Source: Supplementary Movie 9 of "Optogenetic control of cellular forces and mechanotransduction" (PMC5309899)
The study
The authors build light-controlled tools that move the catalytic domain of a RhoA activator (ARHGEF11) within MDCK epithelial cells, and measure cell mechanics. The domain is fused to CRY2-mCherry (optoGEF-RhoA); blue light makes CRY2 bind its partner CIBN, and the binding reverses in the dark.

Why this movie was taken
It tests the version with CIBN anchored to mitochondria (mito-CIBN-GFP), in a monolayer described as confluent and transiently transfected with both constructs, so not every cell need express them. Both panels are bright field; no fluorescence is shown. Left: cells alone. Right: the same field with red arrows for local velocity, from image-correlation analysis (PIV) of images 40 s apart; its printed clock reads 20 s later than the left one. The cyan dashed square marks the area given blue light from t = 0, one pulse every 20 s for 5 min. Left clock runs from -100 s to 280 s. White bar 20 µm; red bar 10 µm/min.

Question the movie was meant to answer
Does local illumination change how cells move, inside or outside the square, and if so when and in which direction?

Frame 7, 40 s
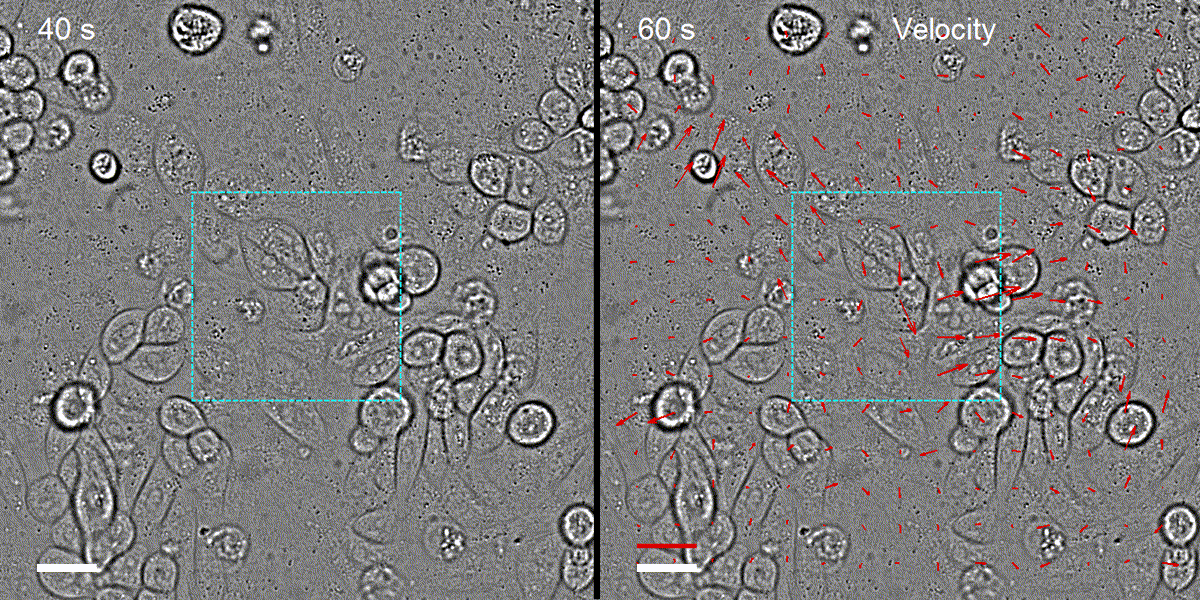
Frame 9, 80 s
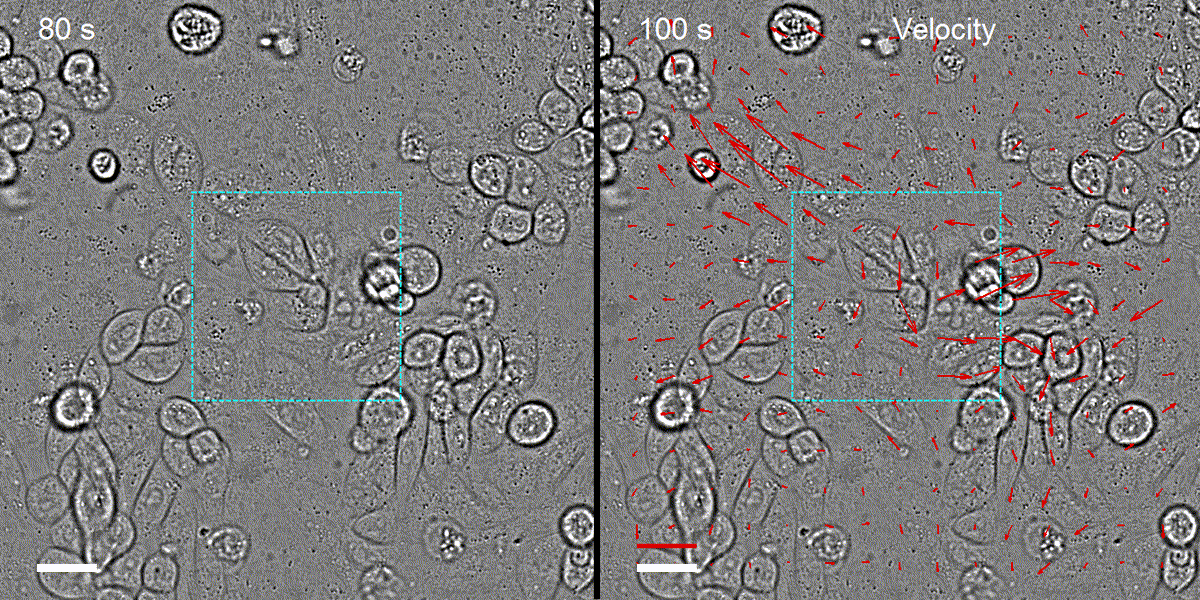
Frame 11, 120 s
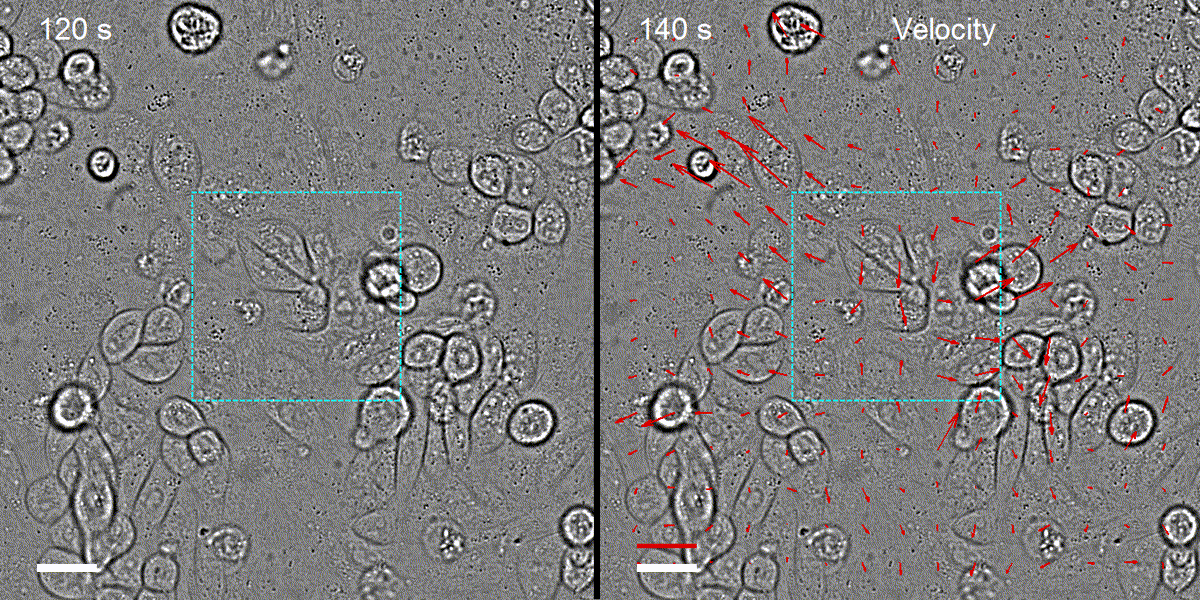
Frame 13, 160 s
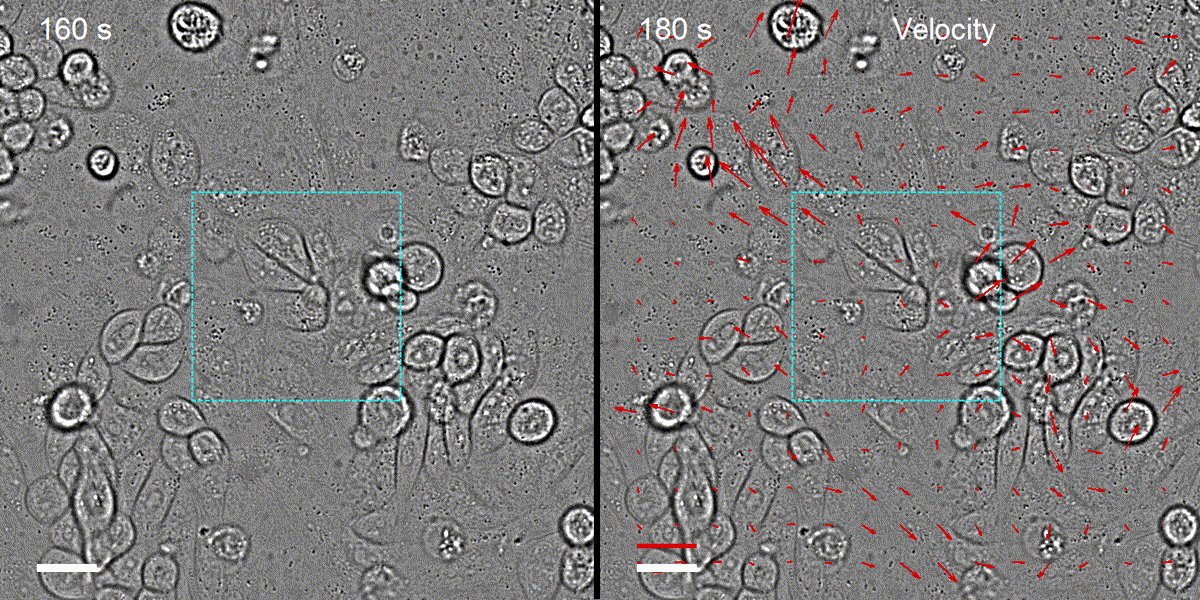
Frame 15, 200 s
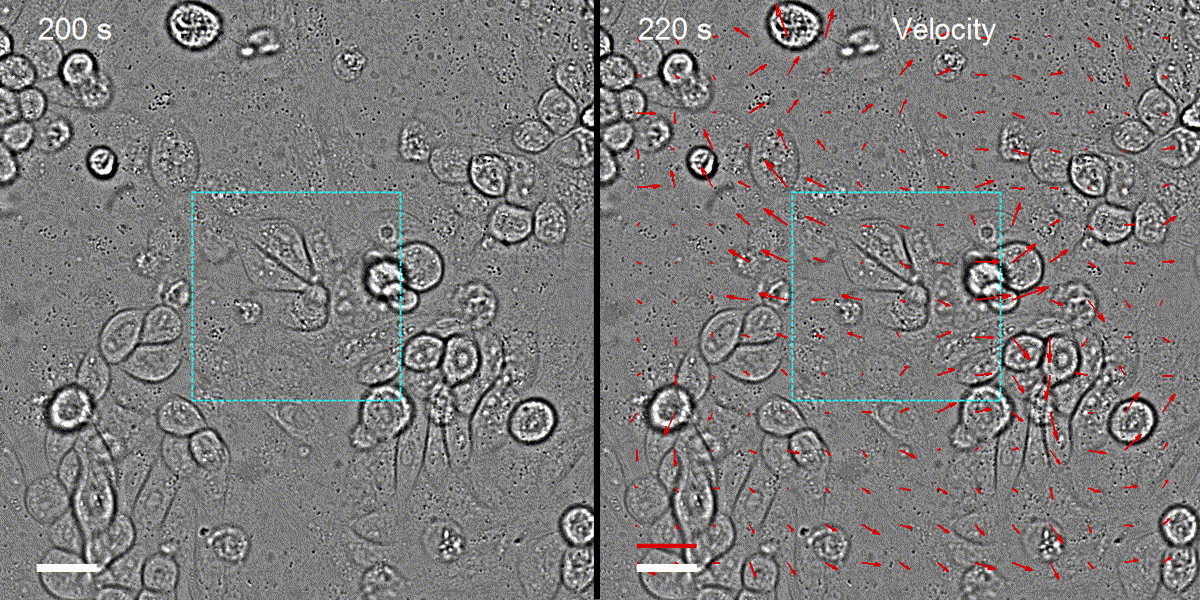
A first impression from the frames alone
Two straight dark lines form in lit cells and converge on one cell-cell contact, parallel to the two outward flow directions. Seen: a diagonal line sharpens across the oval cell from about 60-80 s. A nearly horizontal line running left from the oval/small-cell contact is clear by about 120 s. Both persist to 280 s and meet at the same vertex. Before light only faint boundaries lay there. The diagonal runs along the axis toward the upper-left flow and the horizontal along the axis of the left/right spreading. Inference: a slack lit layer pulled at its margins could form tension wrinkles or taut edges parallel to the pull, with the contact acting as an anchor. Known: thin sheets under uniaxial stretch can wrinkle parallel to the stretch. Shifting overlaps, retraction fibres or a lasting focus change remain possible.

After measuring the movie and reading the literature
Old cell borders sharpen; no new lines
The two "new" dark lines are borders between cells that were already visible before the light; in this one group of three cells one of them sharpens while most borders in the lit square fade, and whether stretching is the cause is untested.

What could not be tested comes first: border tension, cell height, expression of the tool in these cells, a no-GEF bright-field control, and repetition. Everything below concerns one field and one group of three lit cells.

The first reader saw two dark lines form and suggested wrinkles or taut edges parallel to the pull. Both lines (2 of 2) are already there in all four pre-light frames. The "oval cell" is two cells; the diagonal is their shared border, and the horizontal line is the lower border of the left one.

The diagonal does darken: contrast is steady at 41 before light, rises from 40 s, and ends near 80. Its straightening is under a pixel. The horizontal line has no lasting gain overall, although a segment beside the small cell darkens 1.5-fold; it shifts about 2 px. The upper cell's right edge darkens 1.4-fold, and the small cell's right border weakens.

I then sampled all pre-light line segments without choosing them. Nine of 88 lit segments darkened more than 1.4-fold, against 6 of 445 unlit; 8 of the 9 belong to this group. The wider trend goes the other way: 28 of 88 lit segments lost over 30%, against 49 of 445 unlit. Sharpening is thus a local exception where most lines fade, as spreading and flattening cells might do (inference).

Is stretch the cause? The timing fits the outward flow, and one pair of tracked points separates by 6%, but a pair nearer the border separates by only 2%. The coarse field extends about 3% along a nearly horizontal axis. Orientation gives no clear answer: no relation to the diagonal's own axis, a weak one to the horizontal (rho -0.23, block interval -0.44 to -0.02, three axes tried), none in unlit segments. That is a hint for the first reader, but border angles changed by only 1-4 degrees and a steep border darkened too. New wrinkles are unlikely because the lines predate the light; a local change of height or edge steepness explains the images as well. Three cells meeting at a vertex needs no anchor.

The paper reports the expansion, falling traction and falling basal actin (Figs 2-4), and says nothing about borders. The nearest work, PMC9385638, finds straight contacts in stiffer cell pairs and curvier ones after contraction inhibition. A border sharpening beside stronger neighbours would be a modest variation. It stays a low-interest lead until a membrane label and repeats show it.

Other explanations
1) Local change of height, edge steepness or focus, without border tension: about 50%, overlaps the broad explanation. For: borders of different orientation darken in one group while most lit lines fade; bright-field contrast reports edge profile. Against: no z-data; whole-field contrast is steady.
2) New wrinkles or folds in a slack sheet: under 5%. Against: 2 of 2 lines present before light. For: the weak orientation trend.
3) Taut actomyosin cable or anchoring contact: under 5%; no label or recoil test. In Movie 6 (one cell) and Fig. 3d (n=22 cells) basal actin falls under this light; junctional actin was not measured.
4) Spontaneous movement unrelated to light: about 15%. For: one field, and 6 of 445 unlit segments also darken over 1.4-fold. Against: onset after four steady frames, and 9 of 88 lit segments.
5) Retraction fibres or shifting overlap: about 10%, may contribute to the length of the horizontal border.

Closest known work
Nearest: PMC9385638 (opened, passages): slack, undulated contacts become straight in stiffer keratinocyte pairs, and contraction inhibition makes contacts more curvilinear; similar readout, opposite direction, no neighbours pulling. PMC5309899 (opened; source): same relaxation and expansion, no border analysis. PMC9395404 (opened, passages): stretched MDCK II monolayers lose excess surface area; external stretch, AFM. PMC13370384 (opened, passages; preprint): MDCK islands, blebbistatin and external stretch; rupture readout. PMC13137838 (opened, passages): VE-cadherin linearization with myosin light chain dephosphorylation in endothelium under shear, about 20 min. What is left as new: sharpening of one border in one relaxed group of cells, with under 1 px of straightening.

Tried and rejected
Fixed-pixel ranking of line change was dominated by bright round cells moving past pixels; its first version had a mask error. It was replaced by tracked segments. My first claim that the orientation idea simply fails was too strong: the segment test shows a weak, axis-dependent trend. Hand-placed controls were mostly mistraced. A whole-field focus step was rejected. Small-window tracking agrees with outward motion only. Movies 2, 6, 7 and 8 gave no equivalent test.

